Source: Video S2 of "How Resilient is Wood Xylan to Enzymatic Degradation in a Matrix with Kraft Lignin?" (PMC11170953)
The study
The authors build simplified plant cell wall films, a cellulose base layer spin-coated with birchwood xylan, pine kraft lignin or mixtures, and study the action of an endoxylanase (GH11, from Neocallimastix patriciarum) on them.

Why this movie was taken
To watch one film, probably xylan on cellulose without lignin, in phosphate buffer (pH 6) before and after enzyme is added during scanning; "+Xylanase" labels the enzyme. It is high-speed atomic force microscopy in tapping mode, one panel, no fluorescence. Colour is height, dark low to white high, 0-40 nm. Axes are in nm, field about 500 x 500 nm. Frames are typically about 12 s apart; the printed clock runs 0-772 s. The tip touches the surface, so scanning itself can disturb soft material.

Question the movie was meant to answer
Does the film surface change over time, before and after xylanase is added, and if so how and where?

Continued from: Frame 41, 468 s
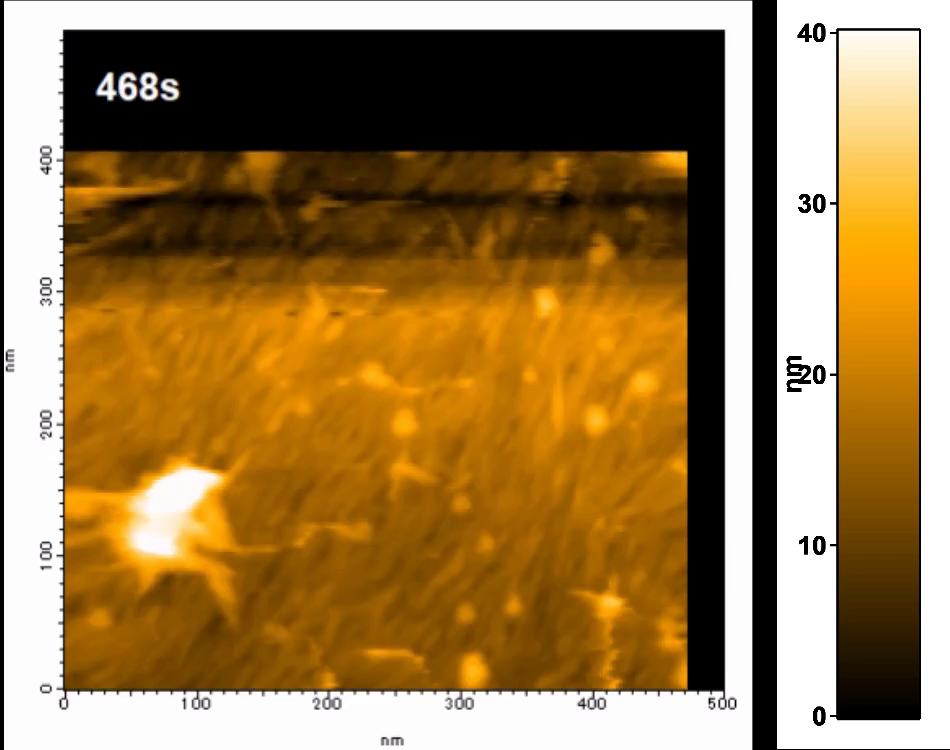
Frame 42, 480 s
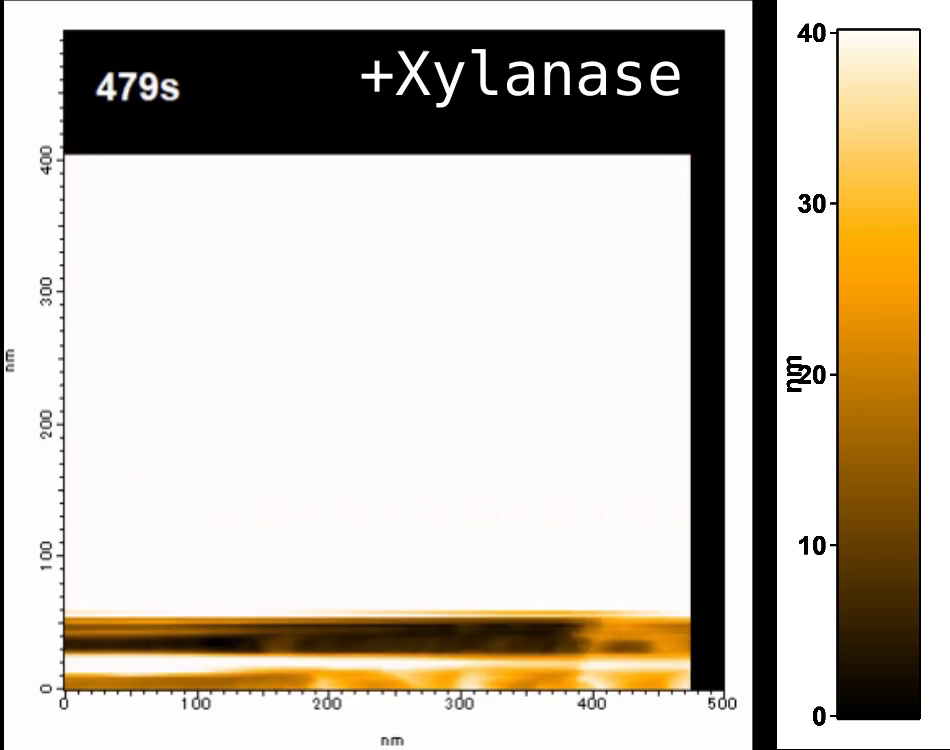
Xylanase has now entered the buffer, according to the label, but the film's response cannot yet be read. Nearly the whole field goes off the top of the height scale at once, ending along scan lines, and the remaining strip swings between about 5 and over 40 nm. A GH11 enzyme is only a few nanometres across, so a bound layer could not raise the surface this way, and digestion would lower it. Injected liquid probably disturbed the probe through flow, pressure or temperature. That makes the 468 s baseline jump more likely to be an early sign of injection, though this remains a guess.

Underneath, enzyme must mix and diffuse to the surface, then seat its cleft on accessible xylan before cutting; none of this is visible. The large clump and strands are masked, not shown to be lost. Mixing could also dislodge weak pieces, so the 468 s surface is the last usable pre-label reference, and any material missing when tracking recovers could have been lost to flow as well as to hydrolysis.

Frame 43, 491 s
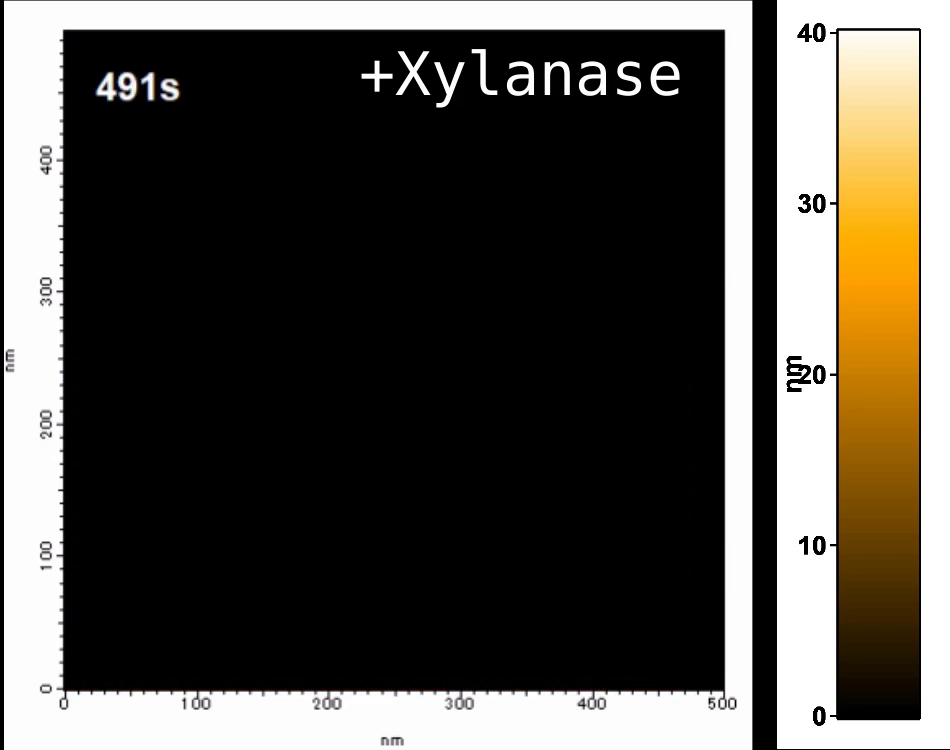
The film's response to xylanase is still hidden, because the whole field now reads at or below the bottom of the height scale, with no grain, particles or clump. This cannot be sudden digestion: a GH11 enzyme leaves cellulose essentially untouched, so even complete xylan removal should expose the fibrous base rather than a featureless plane. The swing from above the scale at 480 s to below it within one frame instead fits lost tracking or a blank scan after injection.

Meanwhile, enzyme is probably still reaching the surface. A protein of this size diffuses only some tens of micrometres in 12 s, so stirring by the injected liquid would largely set its arrival over longer distances. Cutting may already have begun, but nothing here shows it. If the tip is off the surface, scraping has also paused, so the earlier wear rate cannot be carried across this gap when judging later losses.

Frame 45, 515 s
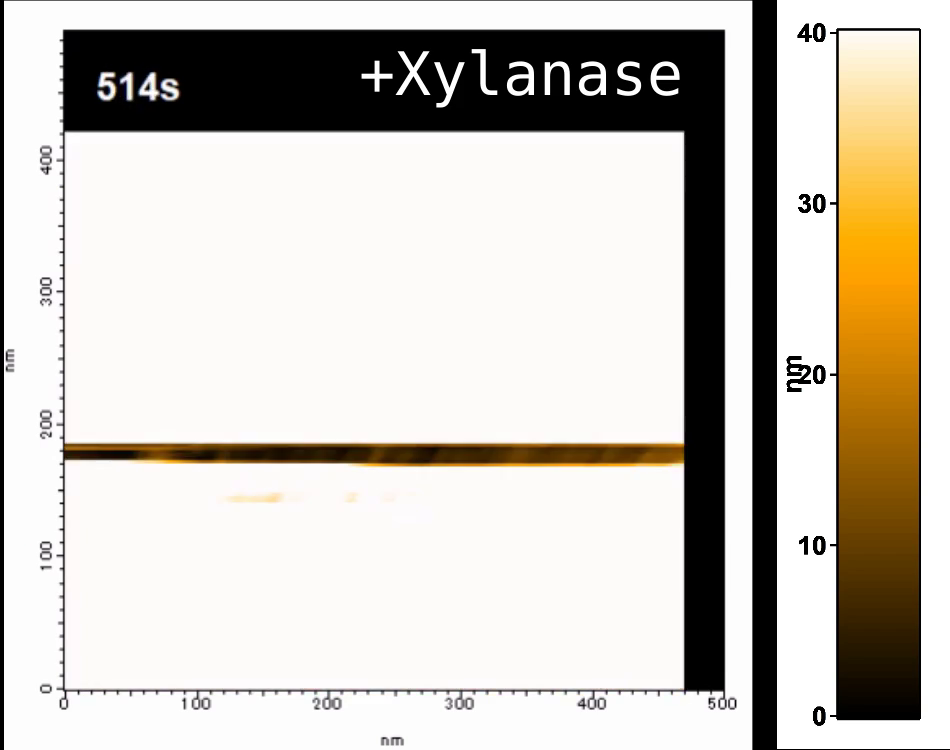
Xylanase has now been in the buffer for at least about 35 s by the label, so chain cutting could be under way wherever enzyme has reached exposed xylan, but the film's response is still hidden. The field stays blank through 503 s, then returns almost wholly above the height scale. Only a strip about 15 nm wide can be read, with faint slanted streaks over a floor of roughly 3 to 15 nm. These resemble the earlier fibrous grain, so the cellulose-like base probably survives there, as expected for an enzyme that spares cellulose. The strip is too narrow to show whether any xylan clump has shrunk.

The return of grain favours reading the blank at 491 s as missing data rather than as low height. The empty margins along two edges are much as they were at 468 s, having built up since early in the film, so they record slow drift between film and probe rather than a jump at injection. Polymer absent from these margins is unscanned, not digested.

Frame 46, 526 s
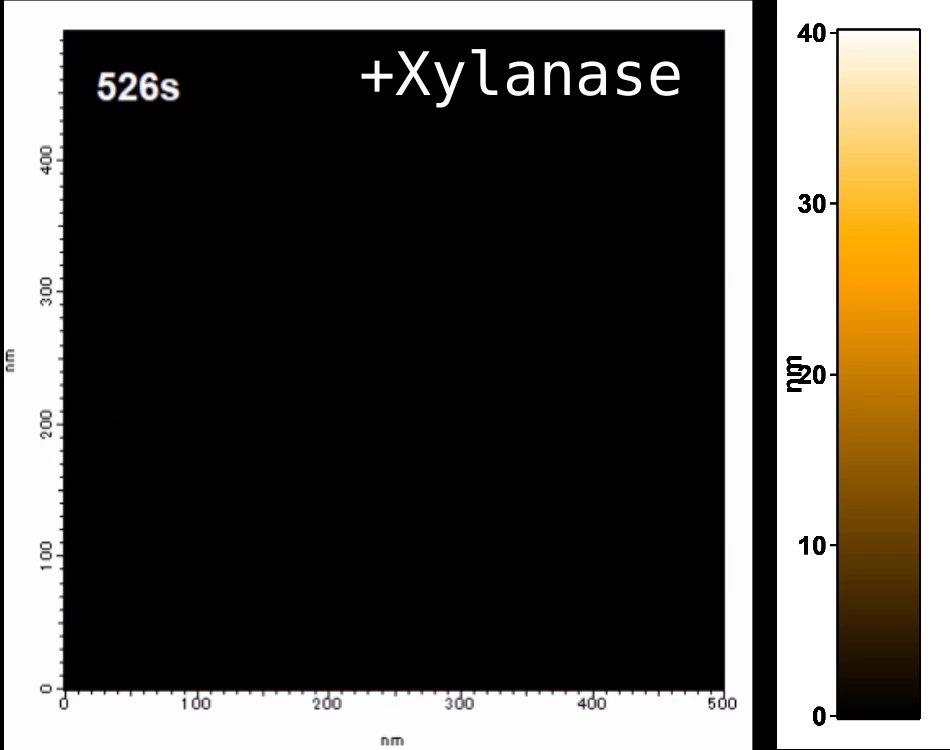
The film's response to xylanase is still hidden, about 46 s after the label appeared, because the whole field is blank again. The narrow strip of grain readable at 515 s has gone along with everything else, which fits missing data or lost tracking. It cannot be loss of the film, since a GH11 enzyme would leave the cellulose base in place.

Underneath, any enzyme that has reached the surface is probably cutting the most exposed xylan first: loose strands and the outer fringe of the large clump. Known GH11 enzymes often make tens to hundreds of cuts per second on soluble xylan, but packed or cellulose-bound chains are harder to fit into the cleft. The strands could therefore weaken before the clump's core shrinks, though nothing here shows that. The unseen interval since 468 s keeps growing, so losses found later can be placed within it but not timed.

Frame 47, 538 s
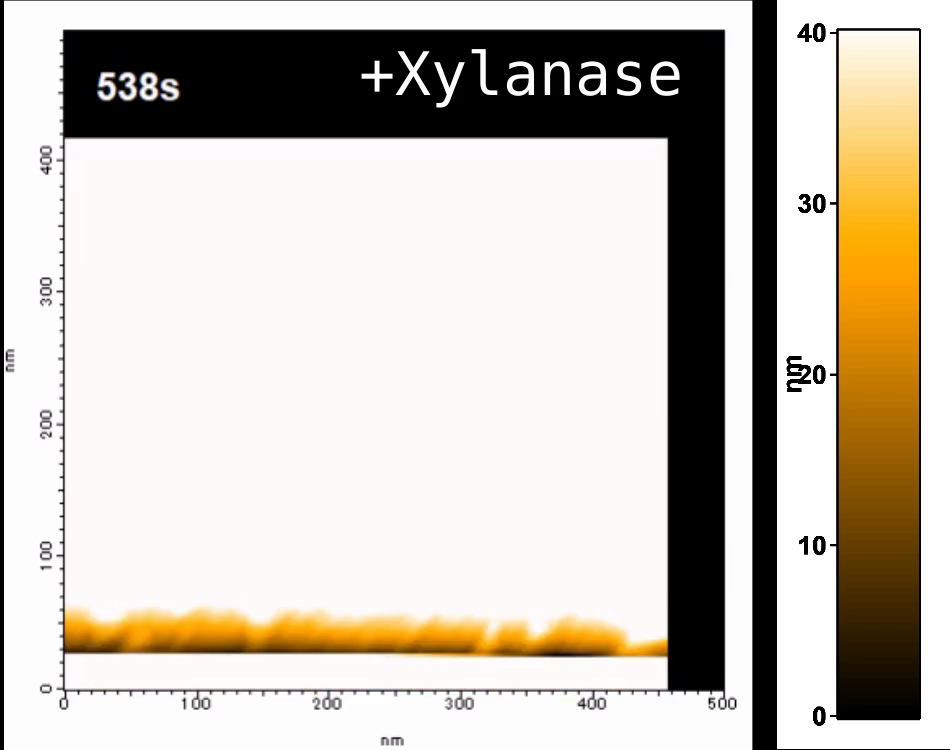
Xylanase action is still unreadable nearly a minute after the label appeared, although the tip is again registering some surface. Most of the recovered field lies above the height scale. Only a strip about 30 nm wide near the lower edge can be read, and its floor climbs from about 10 to over 35 nm across that width. Neither swollen xylan nor bound enzyme would form such a straight, field-wide ramp, so the probe baseline is probably still drifting after injection.

Slanted streaks ride on the ramp, with relief of perhaps 10 nm or less. They resemble the earlier grain, modestly strengthening the view from 515 s that the cellulose-like base survives. No tall clump stands out in the strip, but judging by the 468 s positions it probably runs beside the large clump rather than across its body, so this says nothing about xylan loss. Cutting of accessible chains is probably under way elsewhere, unseen; the large clump and strands remain masked.

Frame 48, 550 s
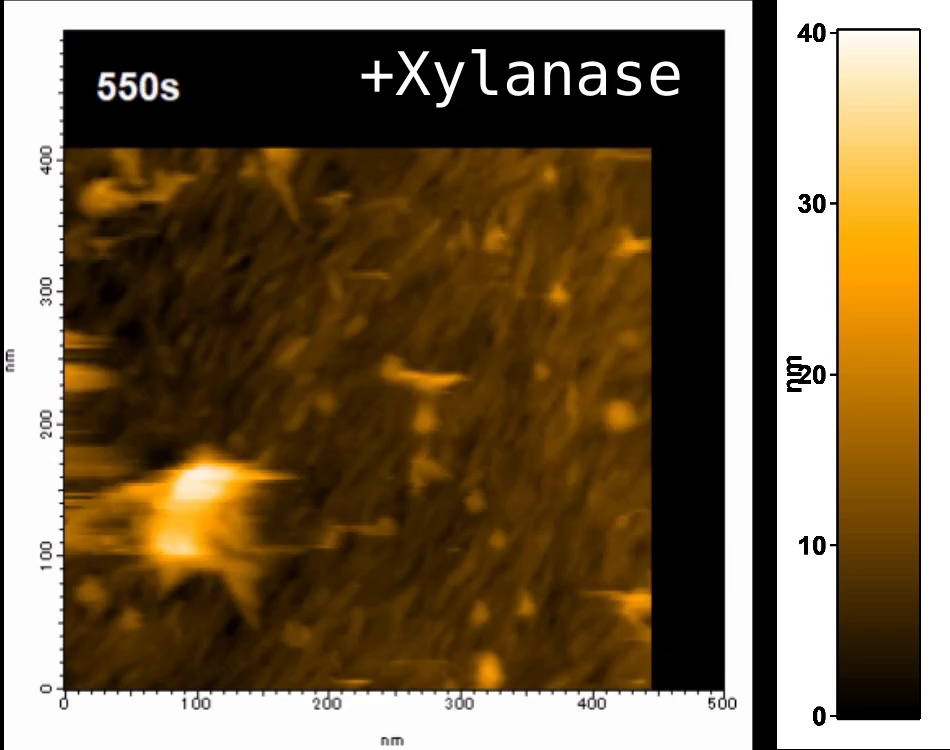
The film has come through at least 70 s of labelled xylanase exposure with its cellulose-like base intact and its largest clump still standing. The slanted grain and many round particles are readable again over a floor of about 3 to 10 nm, and the grain keeps its pre-label pattern, as expected for an enzyme that spares cellulose. It also confirms that the blank and saturated scans were tracking failures.

The clump, probably xylan, shows no clear erosion: it still reaches nearly 40 nm and keeps the two summits and the roughly 29 nm saddle between them that it had before the label. The slender wavy strand also remains. Enzyme may still be arriving, or may have cut only outer, hydrated chains; for this enzyme on xylan assemblies, binding is reported to limit the rate more than cutting does [PMC11898079]. The clump's wider outline is probably tip drag, because streaks beside it follow the scan lines.

A bar about 20 nm high runs from what is probably the particle beside the former central clump, so material there was probably flattened or displaced at 468 s rather than wholly removed, or has re-adhered. No clear digestion stands out yet.

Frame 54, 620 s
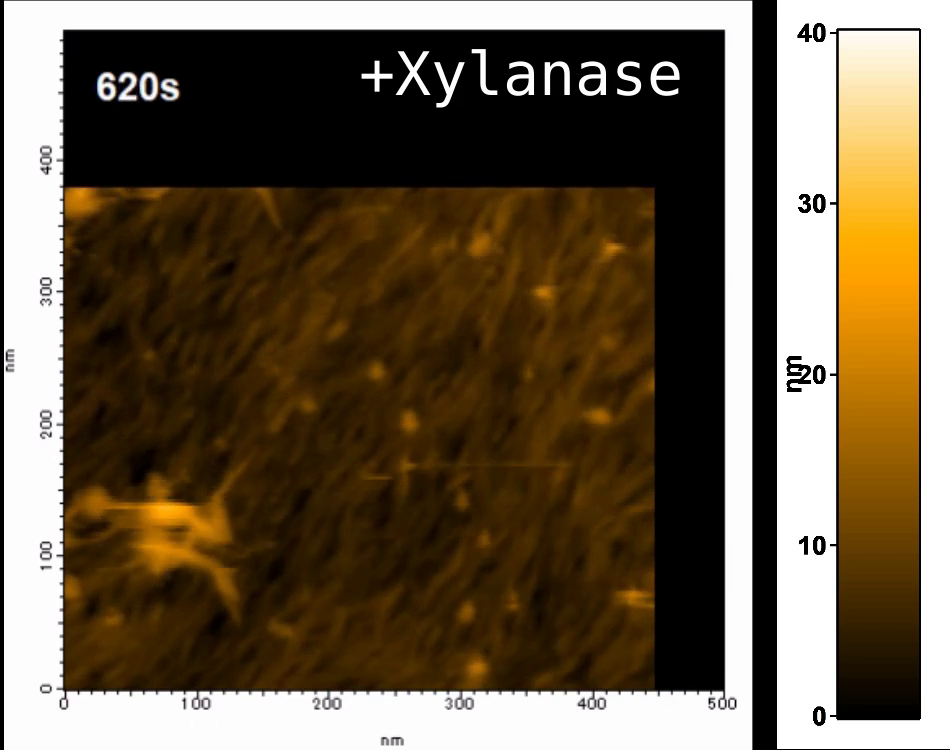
The large clump, the most durable overlying aggregate before enzyme, has now partly collapsed about 140 s after the label appeared. Its losses were gradual at first: the second summit, about 30 nm high until 573 s, had sunk by 597 s, and the flank beyond the main summit drew in while that summit still stood near 36 nm at 608 s. By 620 s the summit region had dropped from about 33 to 11 nm and the old saddle had deepened into a gap, leaving two strands about 20 to 27 nm high. The footprint shrank by about 30% in those 12 s, roughly six times faster than since 561 s. The floor dropped less than 1 nm, so a baseline shift cannot explain this. It is the best candidate so far for digestion: internal cuts probably loosened the swollen xylan network until it gave way or the tip pulled it off. The diagonal ridge also failed abruptly without enzyme, so tip wear alone remains possible.

The wavy strand went first: its middle, still present at 550 s, was lost by 561 s and its end knob by 608 s, in line with my 526 s expectation that strands yield before the clump. The bar beside the former central clump was gone by 573 s, leaving its round particle. Grain and most particles persist, so loss remains selective.

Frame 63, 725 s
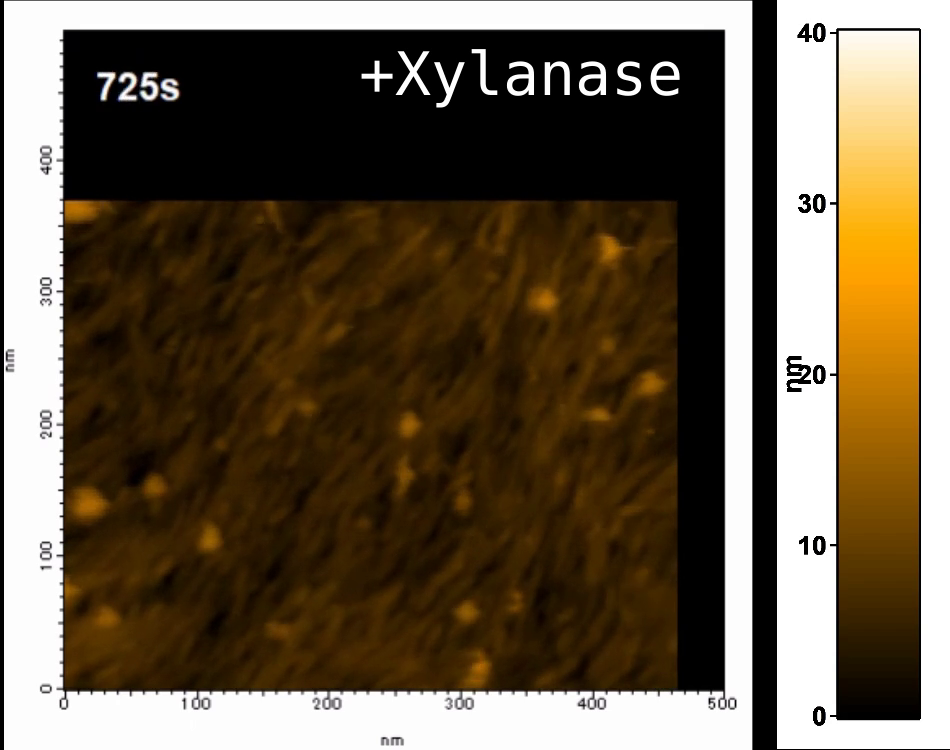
The large clump is now dismantled down to the fibrous base, about 245 s after the xylanase label appeared. Loss swept across it from the summit side: the upper strand fell from about 27 nm to floor level by 631 s, while the lower arm thinned through 655 s, briefly re-gathered to about 20 nm at 667 s, broke into ragged pieces by 678 s and was gone by 690 s. Such a one-sided, piecewise retreat does not look like even surface thinning; internal cuts probably weakened the xylan network and tip drag removed the fragments. Three round particles remain on or beside its former footprint, at least two of them uncovered as it cleared, so the clump had been lying over particles.

The small clump near the opposite lower edge stretched into a hooked strand and disappeared by 725 s. Three widely spaced round particles also vanished after long stability, one between 690 and 702 s and two between 714 and 725 s. Enzyme may have undercut their attachments, but tip removal is possible. Other particles and the cellulose-like grain persist, so loss remains selective.

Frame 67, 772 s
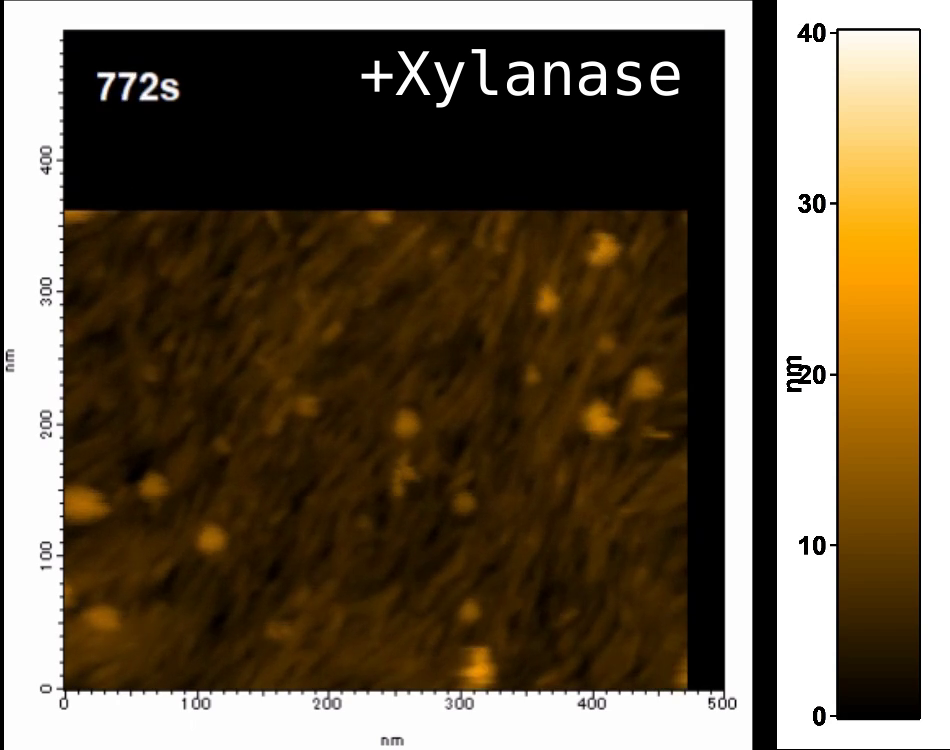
The film has reached a nearly spent state about 290 s after the xylanase label: apart from a fragment cut by the edge of the scanned area, the tall aggregates are gone, and what remains is the fibrous, cellulose-like base with its round particles. The grain keeps its pattern at roughly 3 to 10 nm, as expected for an enzyme that spares cellulose. Losses have largely stopped, probably because little loose xylan is left, though one more small particle has sunk to floor level, and height cannot exclude a thin xylan layer still bound to the fibrils.

The particles are anchored but not rigid. One near where the V's upright arm had reached at 35 s turned ragged at 748 and 760 s, then looked compact again by 772 s. Another flickered between flat and round, then broadened at 772 s. Several others broadened too, so a change in tip or contact force is likelier than growth, although this one may also have caught a drifting fragment. A small particle showing from 748 s sits where one was visible before the label and until 550 s, so it is probably the same particle registering again.

The later collapse of the large clump fits xylan digestion, but wear before the label leaves the enzyme's share unmeasured without a matched enzyme-free control.

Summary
The film models a plant cell wall: a fibrous base, probably cellulose, carries tall aggregates, probably swollen birchwood xylan. A GH11 xylanase should cut xylan internally while sparing cellulose.

Before enzyme, the aggregates already flexed and detached under the scanning tip. The V-shaped aggregate swung about its base, then split by 70 s. The arch thinned until about 175 s, the diagonal ridge collapsed in two steps between 187 and 210 s, and the central clump was flattened by 468 s. The large clump, near 40 nm, was the main survivor, though its footprint nearly halved between 70 and 456 s. Over that time about 70% of the material standing above the base was lost from the area that stayed in view.

The xylanase label appeared at 480 s, but tracking failed until about 550 s. The clump then still stood with its pre-label shape. A thin strand running from it broke by 561 s; the clump's summit side collapsed between 608 and 620 s, and the rest was gone by 690 s, probably because cuts loosened the xylan network and the tip removed the pieces. By 772 s, fibrous grain and round particles remained across nearly all the scanned area; the film's upper part had left the field.

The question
The movie answers partly. It clearly shows the surface changing both before and after xylanase, with losses confined mainly to material lying on the base. Frames from 0 to 468 s show loss without labelled enzyme; 550 to 690 s show the large clump collapsing; 772 s shows the base surviving, its grain pattern unchanged. The clump's slow wear followed by rapid collapse suggests digestion: its footprint shrank about six times faster between 608 and 620 s than between 561 and 608 s.

The movie does not show how much loss the enzyme caused. Earlier aggregates also detached abruptly, injection disturbed the probe, and frames from 480 to 538 s are largely unreadable. The study's separate enzyme-free scan of a xylan film shows clumps dragged and reshaped but still standing after about 400 s, yet it is a different area without an injection, so it is not a matched control. Nor can height exclude a thin xylan layer still bound to the base.

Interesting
First, the large clump's collapse came late and suddenly. It looked unchanged at 550 s, wore slowly to 608 s, then lost its summit side within one frame, and the loss swept across to its other side by 690 s. A swollen network may hold until enough internal cuts have broken its links, or one weak contact may simply have failed under the tip. The sequence is clear; the cause is uncertain. Compare active with inactivated enzyme, injected identically, at several tip forces.

Second, round particles lay at or beside the footprints of the large and central clumps, and at least two were uncovered as the large clump cleared. They may anchor aggregates, or be dense xylan cores or cellulose particles; traces of lignin are another possibility, since the study's xylan/lignin film has a floor crowded with small round particles. Most persisted, but three vanished between 690 and 725 s; anchoring is a guess. Test bare cellulose films, chemical mapping, and whether clumps sit on particles more often than chance.

Third, the diagonal ridge's connected strands went in two successive steps, upper half by 199 s and lower half by 210 s, suggesting that joined chains share load and peel from a failed contact toward a held end. I am moderately sure they were linked. Measure adhesion by force spectroscopy and vary xylan loading, tip force and unscanned intervals.

